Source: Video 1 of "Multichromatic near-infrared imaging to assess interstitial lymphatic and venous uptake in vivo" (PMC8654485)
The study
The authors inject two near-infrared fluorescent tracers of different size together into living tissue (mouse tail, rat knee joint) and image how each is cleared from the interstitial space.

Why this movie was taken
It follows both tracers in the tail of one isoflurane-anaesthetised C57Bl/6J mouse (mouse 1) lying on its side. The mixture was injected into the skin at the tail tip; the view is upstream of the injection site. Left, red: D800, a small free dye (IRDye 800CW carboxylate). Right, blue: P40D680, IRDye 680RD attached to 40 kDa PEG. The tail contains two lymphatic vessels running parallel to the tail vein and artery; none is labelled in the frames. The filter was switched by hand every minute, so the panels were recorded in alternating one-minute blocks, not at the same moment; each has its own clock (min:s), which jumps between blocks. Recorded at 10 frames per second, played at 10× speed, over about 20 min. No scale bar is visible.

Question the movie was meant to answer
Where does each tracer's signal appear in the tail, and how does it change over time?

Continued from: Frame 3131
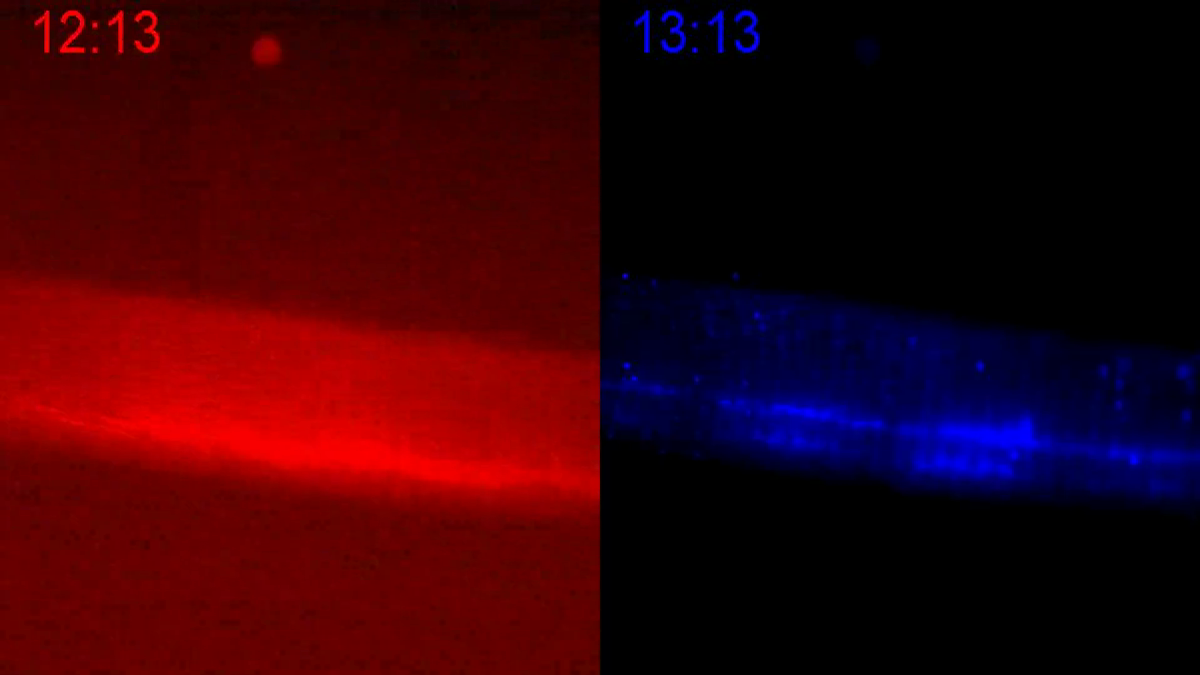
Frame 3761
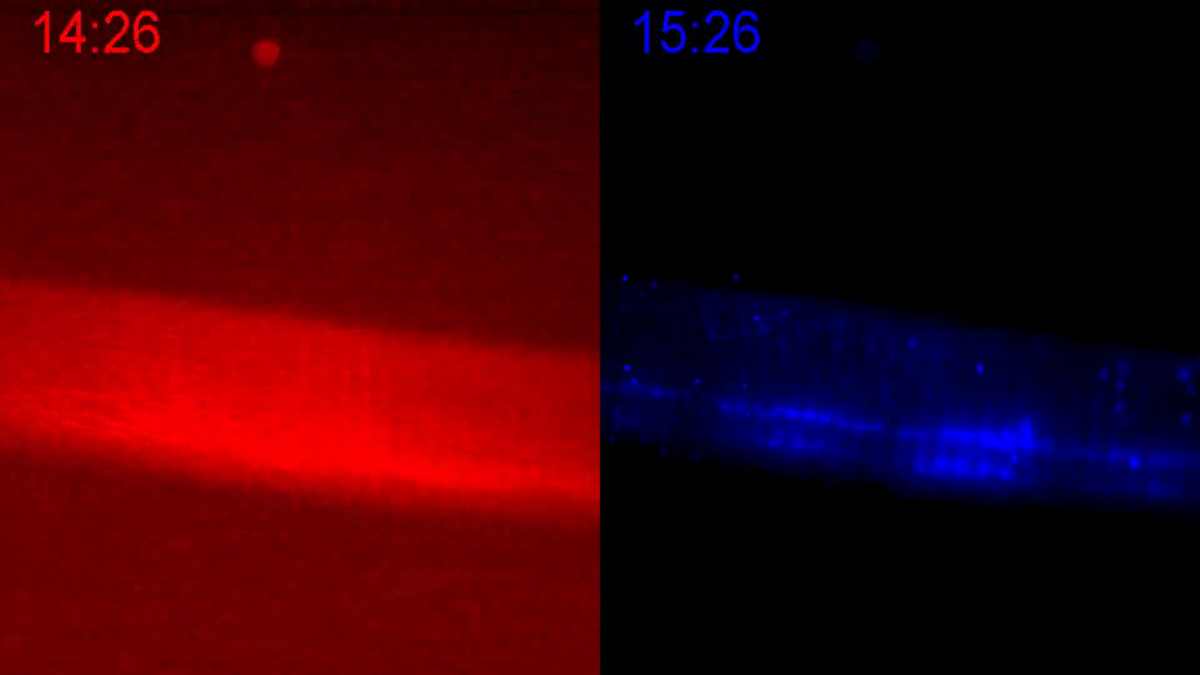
D800 keeps building up in the tail tissue, and the contrast between its vessel and the surrounding skin keeps falling. From 12:13 to 14:26 the tissue brightens by about the same amount beside the vessel band as at the tail's far edge. An even rise favours recirculating dye leaking from skin capillaries throughout the tail over a front of dye leaking from this one vessel, although scatter and some vessel leakage may add to it. The band itself hardly gains because it is near display saturation, so its apparent widening is not a measure of leakage. Faint streaks at one end suggest some dye remains in narrow channels.

P40D680 still marks the same segmented lymphatic, with no tissue rise. Its gaps persist from 13:13 to 15:26, and the continuation beyond the brightest stretch is dimmer by about a seventh, while the skin glow dims less. No packet crosses the field in either recorded block, so pumping is absent or too weak to displace visible lymph; contractions in the unrecorded minute could be missed. The brightest stretch of the second path holds its signal, which fits lymph standing in it.

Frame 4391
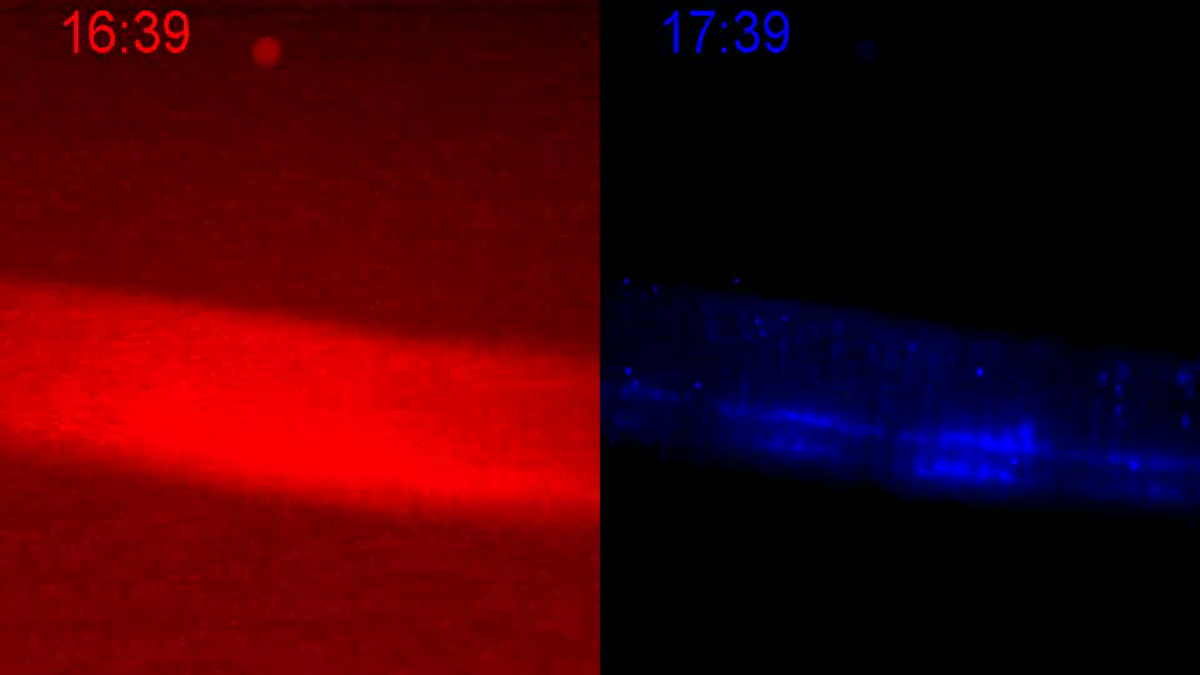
D800 is still accumulating in the tail tissue at 16:39, so delivery still exceeds local removal more than a quarter of an hour into the recording. The depot at the tail tip probably keeps feeding the blood, and dye leaks from skin capillaries faster than it is reabsorbed or, as known for small hydrophilic dyes, cleared by the kidneys. The rise is gradual, and the brightest zone now spreads from the vessel band well across the tail, hiding the faint streaks seen at 14:26. Near-saturation and scatter exaggerate this spread, so vessel leakage cannot be separated from capillary supply, nor vein from lymphatic.

P40D680 stays in its segmented lymphatic, which keeps the same gaps and nearly the same brightness from 15:26 to 17:39, without a matching tissue rise. No filling-emptying cycle is evident in either recorded block, further favouring weakened pumping, possibly under isoflurane. Constant brightness could mean stalled lymph or steady flow; brief contractions could also be missed.

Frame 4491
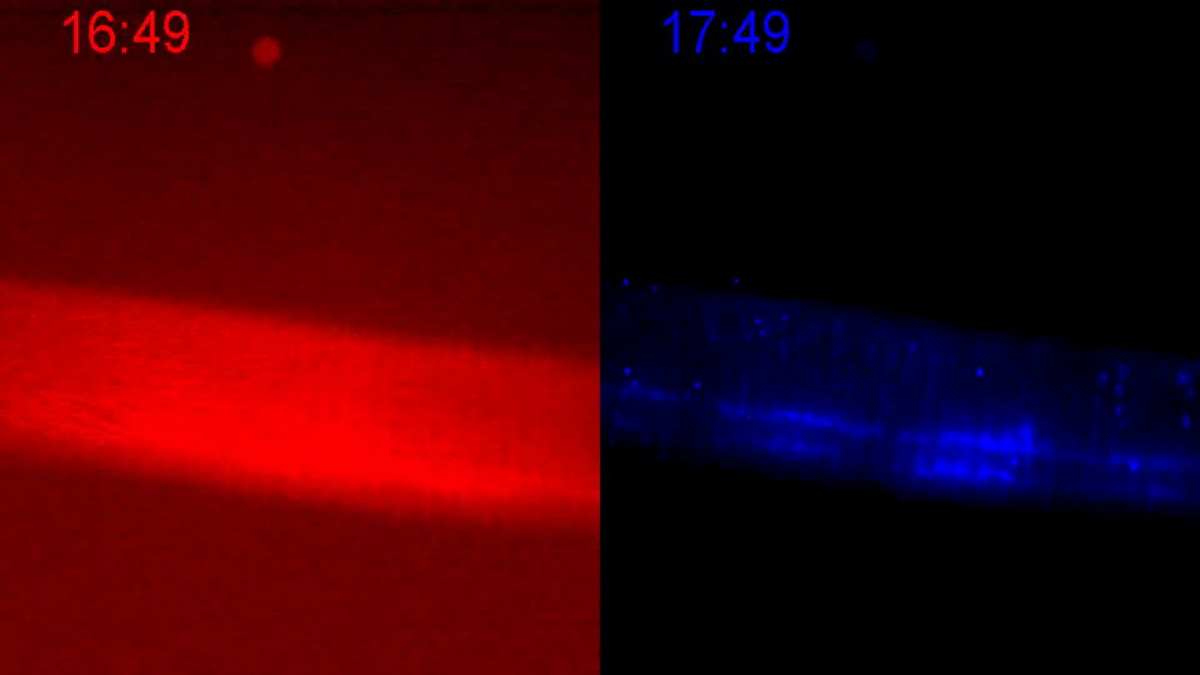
Neither drainage system changed clearly over these ten seconds. The polymer-carrying lymphatic keeps the same gaps and bright stretches from 17:39 to 17:49. Its middle stretch and the glow beside it may be slightly dimmer at the end, but the pattern does not break up or refill. Earlier, this vessel visibly filled or emptied within three to ten seconds, so no comparably strong pulse appears to have occurred here. That agrees with weakened pumping, possibly under isoflurane, but ten seconds could also fall within a pause between contractions, and steady flow through an evenly labelled vessel would look the same.

D800 remains spread through the tail tissue, with no clear rise, pulse or clearing from 16:39 to 16:49. Its slow accumulation over minutes would barely show in so short an interval, and near-saturation could hide small gains, so this stability does not show that supply and removal have balanced.

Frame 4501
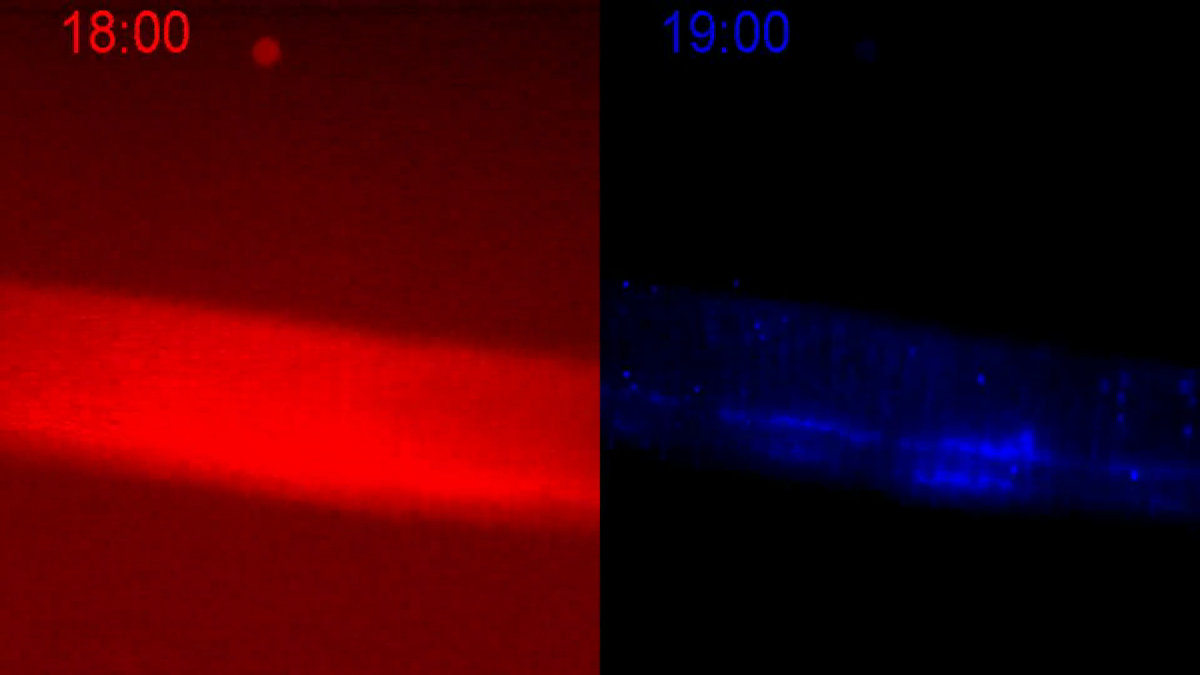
The lymphatics now hold somewhat less labelled lymph in view. Between 17:49 and 19:00, P40D680 fades by about a tenth along the middle stretch, about a fifth along the continuation beyond the brightest stretch, and by a tenth to a quarter along the parallel path. The skin glow and most surface spots dim too, but by only about 3-12%, so a small loss of illumination may contribute while the larger losses probably reflect less tracer. Less polymer may be arriving from the tail tip, or lymph may have moved on slowly; the unrecorded minute prevents a choice. The gaps stay in the same places and no packet is seen, so weak or absent pumping remains plausible. Because both paths fade together, a shared falling supply is possible.

D800 rises slightly in the tissue from 16:49 to 18:00. At the end of the field that had lagged, the gain lies mainly beside the vessel and little reaches the far skin, so the tail has not clearly become more uniform. Continued delivery through blood and capillary leakage would explain a small rise, although near-saturation hides any change around the vessel.

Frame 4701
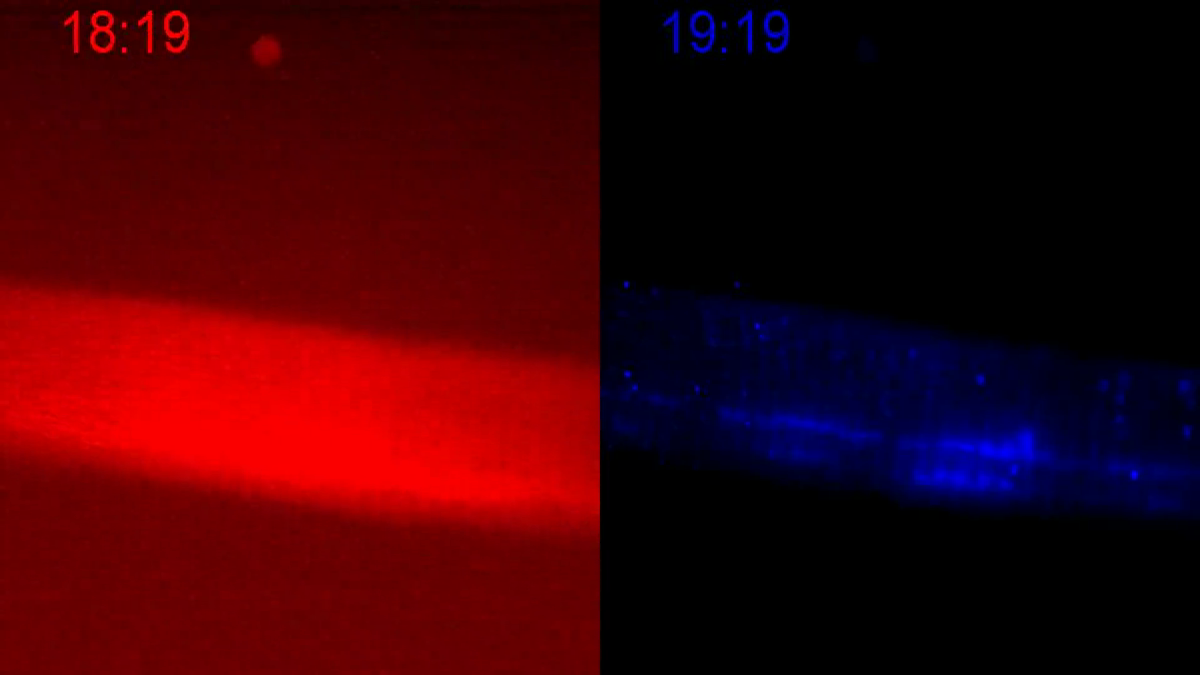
The polymer-carrying lymphatic completes no visible filling-emptying cycle over these 19 seconds: P40D680 keeps the same gaps and bright stretches from 19:00 to 19:19, with no packet crossing and no stretch clearly breaking up or refilling. This window is as long as most of the intervals between the earlier packets, so the steadiness supports weakened or absent pumping, possibly under isoflurane, more than the ten-second view at 17:49 did. The reduced filling seen at 19:00 also persists, making a brief emptied phase less likely, though stalled lymph and slow steady flow still look alike.

D800 remains throughout the tail tissue without a pulse or clear further rise. At the end of the field that had lagged, the glow beside the vessel is slightly dimmer by 18:19 than at 18:00. The haze beyond the tail varies too, and the change is too small to indicate clearance. Supply and removal over minutes cannot be judged from this interval.

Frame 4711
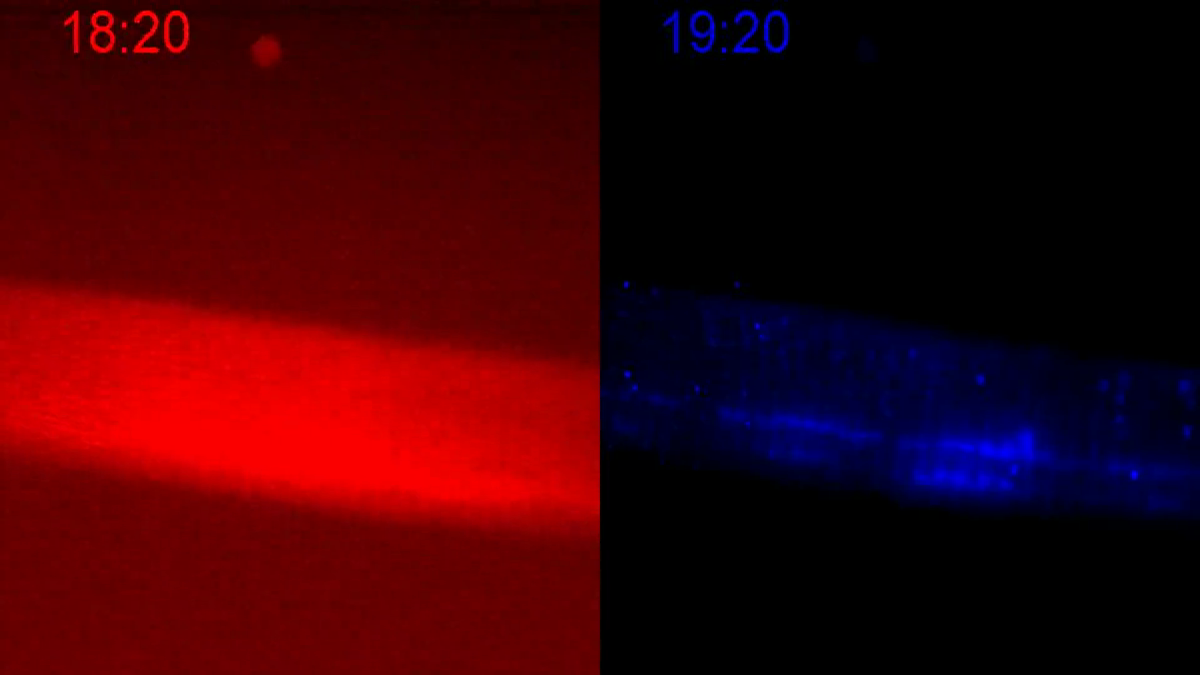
Neither drainage route changed visibly over this second. The polymer-carrying lymphatic keeps the same gaps and bright stretches from 19:19 to 19:20, so P40D680 shows no new filling or emptying. One second is too short to add to the case for lost pumping or to tell stalled lymph from steady flow. D800 stays spread through the tail tissue from 18:19 to 18:20. Its small brightness differences are patchy and no larger than noise, so they indicate neither further leakage nor clearance.

The contrast built up over the recording therefore remains. The polymer is still largely confined to narrow paths, as expected if it is retained in lymph, while the small dye fills the tissue, probably after entering blood and leaking from skin capillaries. Tissue glow and near-saturation now hide D800's vessel. The early travelling packet shows that some D800 entered lymph, and the later band without pulses was probably the vein, but no label confirms it.

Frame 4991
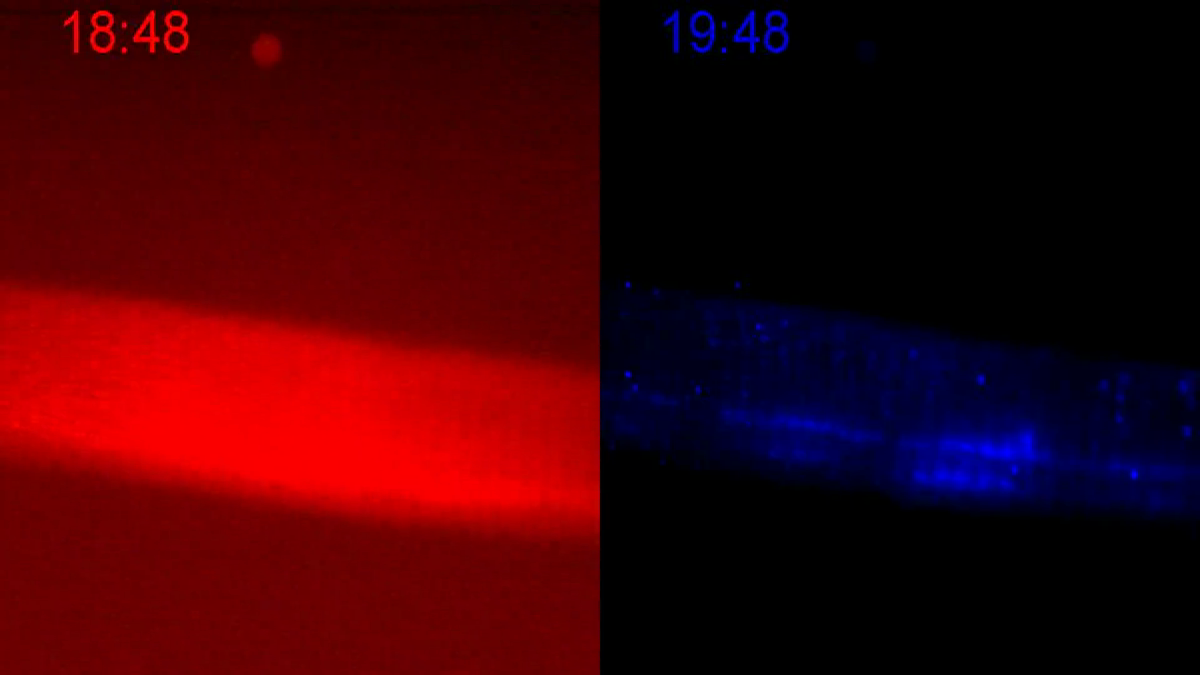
The polymer-carrying lymphatics still complete no visible filling-emptying cycle. P40D680 keeps the same gaps and bright stretches from 19:20 to 19:48; the middle stretch dims only slightly, partly matching a fall in skin glow. With the steady view from 19:00, this makes about 48 seconds without a packet in either path, whereas comparable blocks before 09:50 each contained one to four. Strong contractions have therefore stopped or become rare, possibly under isoflurane, which is reported to inhibit lymphatic contraction in mice (PMC13568506). A falling supply of lymph as the injected fluid drains could also reduce the stretch that drives pumping. Contractions too weak to displace visible lymph may be missed, and slow steady flow still cannot be told from stalled lymph.

D800 remains throughout the tail tissue without a pulse or clearing. Its brightest zone may reach slightly farther along the tail by 18:48, which would fit continued capillary leakage, but the gain is small and uneven, and near-saturation makes the zone's edge unreliable.

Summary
The tail clears injected solutes through lymphatics and blood vessels, with tracer size probably biasing the route. P40D680 entered collecting lymphatics: the first clear packet crossed the field at 01:13-01:16, and a lasting line was present by 03:08. Until about 09:36, packets swept along the tail in one direction, presumably from tip toward body, each crossing in about 3-6 seconds and mostly 12-26 seconds apart, leaving a dim wake that refilled. Contraction of the vessel wall is the likely cause. A second, parallel path pulsed partly on its own schedule. From 11:00 no packet crossed either path in any recorded block, and both paths were dimmer by 19:00.

D800 first showed a weak packet moving the same way at 00:26-00:29. A stronger band then appeared at 04:05-04:26 and grew through 06:49 with no travelling pulse, between the two lymphatic paths; it was probably the vein. From about 08:07 the tissue brightened out to the tail's far edge, and by 16:39 it largely hid the vessel. Blood-borne dye leaking from skin capillaries probably supplied much of this, with vessel leakage and scatter possible contributors. Between 16:39 and 18:48 there was little further secure gain and no evident clearance.

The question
The movie answers the question largely. P40D680 stayed in two narrow, segmented lymphatic paths, pulsing early and then static and dimming (01:14, 03:27, 05:34, 09:33, 17:49, 19:48). D800 passed briefly through a lymph-like path (00:26-00:29), then occupied a steady, vessel-like band (04:26, 06:00) and spread through the tail tissue (10:00, 16:49, 18:48). P40D680 showed no comparable tissue rise.

The movie does not prove that D800's main vessel is the vein, because nothing is labelled. Early haze could hide faint dye, the panels alternate, and late near-saturation hides the vessel, so arrival times and amounts cannot be compared exactly. This is one animal without a matched control.

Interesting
1. Pumping stops being visible in both lymphatics between 09:36 and 11:00. In rat tails, packet frequency and speed peak soon after injection and then decline (PMC3744037), so reduced filling as injected fluid drains is possible; isoflurane could also inhibit contraction. Confidence is high for the change and low for its cause. Continuous single-channel imaging at different isoflurane doses and injection volumes would test it.

2. D800's band lies about a tenth of a tail width from the main P40D680 line, between the two lymphatic paths, and carries no pulses from 04:05 to 08:49 although both polymer paths pump in the alternating minutes. The small dye probably drains mainly by the vein. Confidence is moderate; the channels were not simultaneous, and scatter could contribute. Simultaneous imaging with a labelled vein and swapped dyes would test this.

3. The line beside the main P40D680 vessel is probably the tail's second collecting lymphatic: at 05:30 its packet led the main one by about three seconds, and at 07:14 it pulsed some 12 seconds before the main line's next strong packet. Its brightest stretch stayed filled long after pumping ceased. Confidence is moderate to high. Abrupt limits shared by both lines probably come from overlying tissue or image processing. Lymphatic-endothelium staining would confirm the two vessels.

